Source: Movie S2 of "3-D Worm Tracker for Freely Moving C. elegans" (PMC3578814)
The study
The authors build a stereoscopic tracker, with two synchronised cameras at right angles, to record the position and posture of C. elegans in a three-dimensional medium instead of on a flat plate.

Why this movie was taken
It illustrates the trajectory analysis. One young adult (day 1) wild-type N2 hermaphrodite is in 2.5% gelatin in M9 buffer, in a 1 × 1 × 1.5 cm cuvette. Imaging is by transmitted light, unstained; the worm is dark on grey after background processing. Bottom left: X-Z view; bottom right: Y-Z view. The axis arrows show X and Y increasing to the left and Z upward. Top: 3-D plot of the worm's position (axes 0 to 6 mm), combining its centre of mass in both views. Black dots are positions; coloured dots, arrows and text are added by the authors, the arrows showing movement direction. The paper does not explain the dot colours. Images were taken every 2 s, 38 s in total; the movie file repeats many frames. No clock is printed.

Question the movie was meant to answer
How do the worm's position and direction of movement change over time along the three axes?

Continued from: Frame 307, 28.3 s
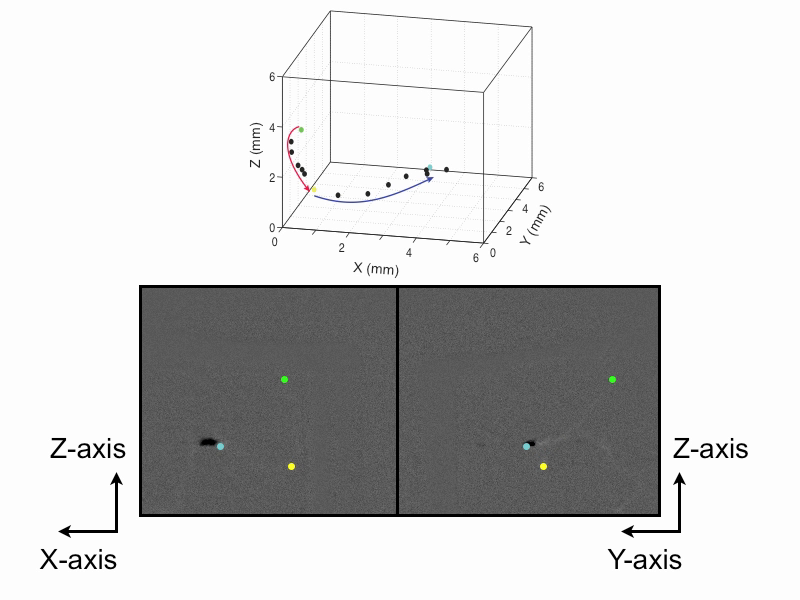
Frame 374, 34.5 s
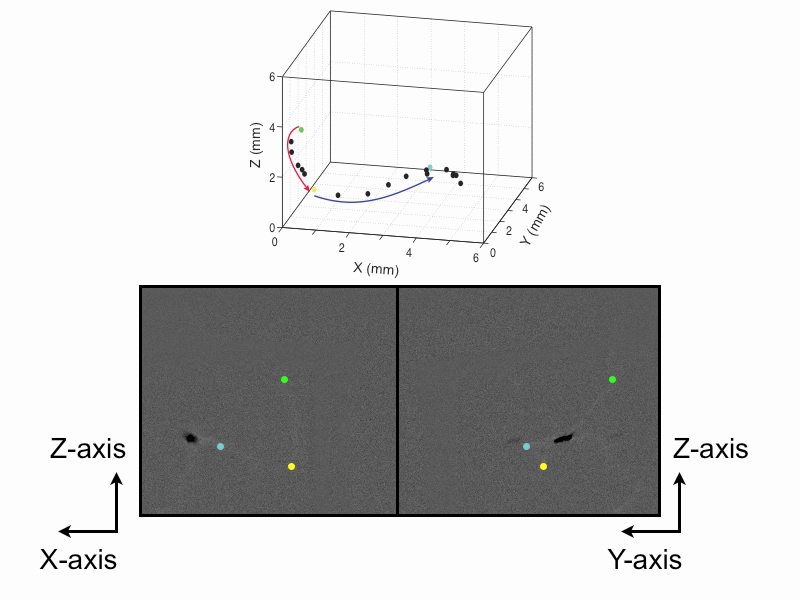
The worm is turning out of its +X run and leaving mainly toward lower Y. Its axis swings first, within one step: a body that lay along X becomes a small spot in the X-Z view and an elongated, wavy shape in the Y-Z view. It now starts near its former leading end and stretches toward lower Y, as if the rest of the body followed that end around a corner. Four new positions take it about 1.5 mm back in Y while it still gains roughly 0.8 mm in X and 0.2 mm in Z. If each step took 2 s, its centre of mass slowed from about 0.2 to 0.1 mm/s after the swing, then recovered to about 0.35 mm/s.

During the slow phase the body stays wavy, then becomes compact in both views. Because the views together cover all three axes, that probably means a strong bend rather than foreshortening alone. It then straightens along −Y as speed returns.

This supports the steering bias suggested earlier. The corner-like swing and continued X gain favour a head-led turn, probably using head motor neurons such as SMD, some of which (SMDD) are needed for head bending and steering on agar [PMC6010301], although a brief AVA-driven reversal or omega turn between images remains possible.

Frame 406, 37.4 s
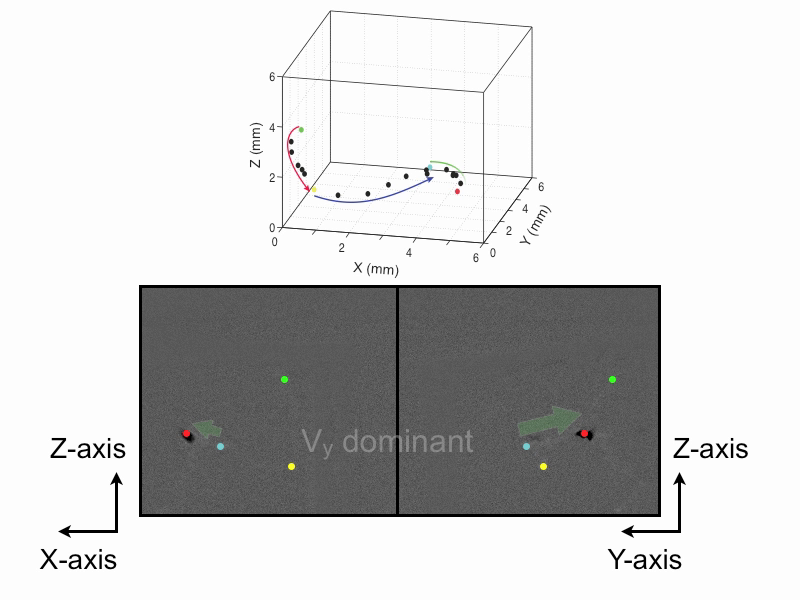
The worm carries its −Y run one step further, then probably begins bending again. Its centre of mass moves roughly 1 mm toward lower Y, with only about 0.1 mm gained in each of X and Z. That is nearly 0.5 mm/s over one 2 s step, so speed has fully recovered after the turn. The body, stretched along this path before, is now kinked in the Y-Z view and short and oblique in the X-Z view, suggesting a bend, although the authors' dot hides part of it. The posture is then held while their arrows fade in, which is no evidence of a pause.

Their "Vy dominant" label sums up the third run: about 2.7 mm lost in Y, 1.4 mm gained in X and 0.3 mm in Z. The 19 plotted steps match 38 s, supporting the 2 s interval. Across three runs the worm changed its dominant axes twice, probably by redirecting one body-wave engine with head steering; reversals between images remain possible.

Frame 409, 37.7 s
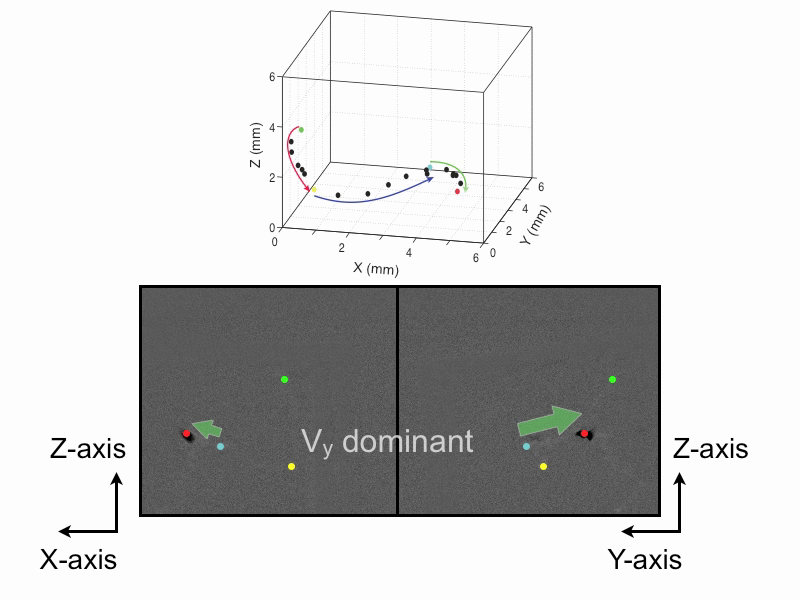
The worm shows no new movement here: its kinked body and latest centre of mass are unchanged in both views while the authors' third arrow and label continue to strengthen. This is almost certainly the held final image, so the suspected new bend cannot be followed to a turn, reversal or rest.

The completed track shows what steering did to the worm's range. The third run is a net 3 mm, or about 0.25 mm/s over six 2 s steps, with the mid-turn slowdown included. Its arrow falls in the plot because losing Y shifts points downward in this projection; the worm actually rose slightly. The −Y heading undid about two-thirds of the earlier Y gain, so the worm ends only about 5.2 mm from its start after at least 12 mm of travel. Successive heading changes thus let it sample all three axes locally, but one track cannot show whether it was searching or following a cue.

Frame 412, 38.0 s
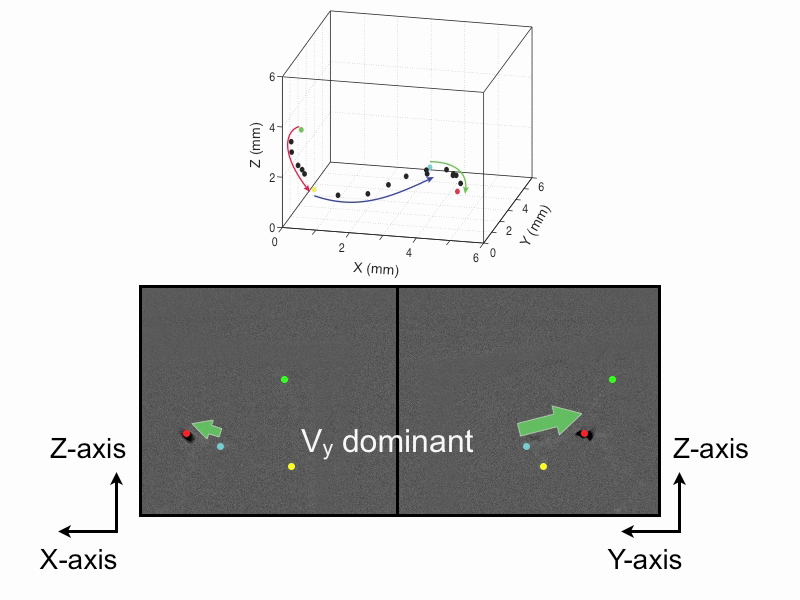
The worm shows no new movement here: its kinked body and final centre of mass stay fixed in both views while the authors' last arrow and label finish brightening. This is the held final image, so it says nothing about rest, and whether the suspected bend led to another turn stays unknown.

Over the whole track, the worm's two large turns began alike and ended differently. Entering +X and leaving it for −Y, the body axis swung by roughly a right angle within about one 2 s step, with the body lying near where its leading end had been. After the first swing it kept nearly 0.4 mm/s or more. After the second it slowed to about 0.1 mm/s and bent strongly before running again, so its centre of mass changed course over several steps. Both are probably head-led swerves during forward crawling; the slow phase could also hide a brief AVA-driven reversal. Telling these apart would need faster imaging that resolves the head and the body waves.

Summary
The worm crawls by passing muscle-driven bends along its pressurised body and pushing against the surrounding gelatin. Motor neurons shape these bends, and head and neck bending probably steers them. Individual waves, and which end was the head, were not resolved.

From 0 to 12.7 s the worm descended about 3.8 mm and gained about 3.2 mm in Y, with its body mostly aligned with its path. By 15.3 s it had turned abruptly along +X, lying lengthwise in X-Z and almost end-on in Y-Z. It then climbed, nearly stalled by 25.9 s while changing posture, and resumed +X travel by 28.3 s. Between then and 34.5 s its body axis swung toward lower Y within one step; it then slowed, bent strongly and sped up again, continuing until 37.4 s. Unchanged stretches were probably held images.

Persistent runs favour AVB/PVC-driven forward crawling, but reversals between images remain possible. Sinking cannot explain the lateral travel or the climb.

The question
The movie answers clearly for overall position and dominant direction, and only partly for how the worm changed direction. It travelled mainly along −Z and +Y (0 to 12.7 s; net just over 0.4 mm/s), then +X with a smaller gain in Y and Z (15.3 to 25.9 s; about 0.25 mm/s), then −Y with some further +X (28.3 to 37.4 s; about 0.25 mm/s). It covered at least 12 mm but ended about 5.2 mm from its start, displaced roughly +4.3 mm in X, +1.3 mm in Y and −2.6 mm in Z. The frames at 12.7, 15.3, 28.3 and 38.0 s show this best. Speeds assume 2 s steps.

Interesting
1. Successive turns lay in different planes: the descent steepened near the Y-Z plane, then the worm swerved nearer X-Z (15.3 s), the two planes differing by very roughly 60°. It may roll its dorsoventral bending plane, as swimming worms slowly do [PMC6040744], or bend its head sideways. I am fairly confident that the planes differ, not of the mechanism. Faster, higher-magnification stereo imaging of a vulval or fluorescent landmark would show roll.

2. Both large turns began with the body axis swinging by about a right angle within one step, as if the body followed its leading end round a corner. The worm kept its speed after the first (15.3 s) but slowed to about 0.1 mm/s and bent strongly after the second (28.3 to 34.5 s). Both may be head-led swerves, the second perhaps with a hidden reversal. Confidence is low from one example of each; faster tracking with AVA calcium imaging or silencing could separate them.

3. The worm nearly stalled while changing posture, then went on mainly along +X with its course shifted roughly 40° toward −Y (25.9 to 28.3 s), so slowing need not bring a full reorientation. The slowdown is fairly certain, its cause unknown. An adult in agarose paused with exploratory head movements at the end of each forward phase, before reversing [PMC6040744]. Driving the stop neuron RIS halts worms with posture held [PMC6736843], which fits less well with the posture change here. Many tracks, varied gel stiffness and RIS imaging could distinguish mechanical resistance from a neural pause.

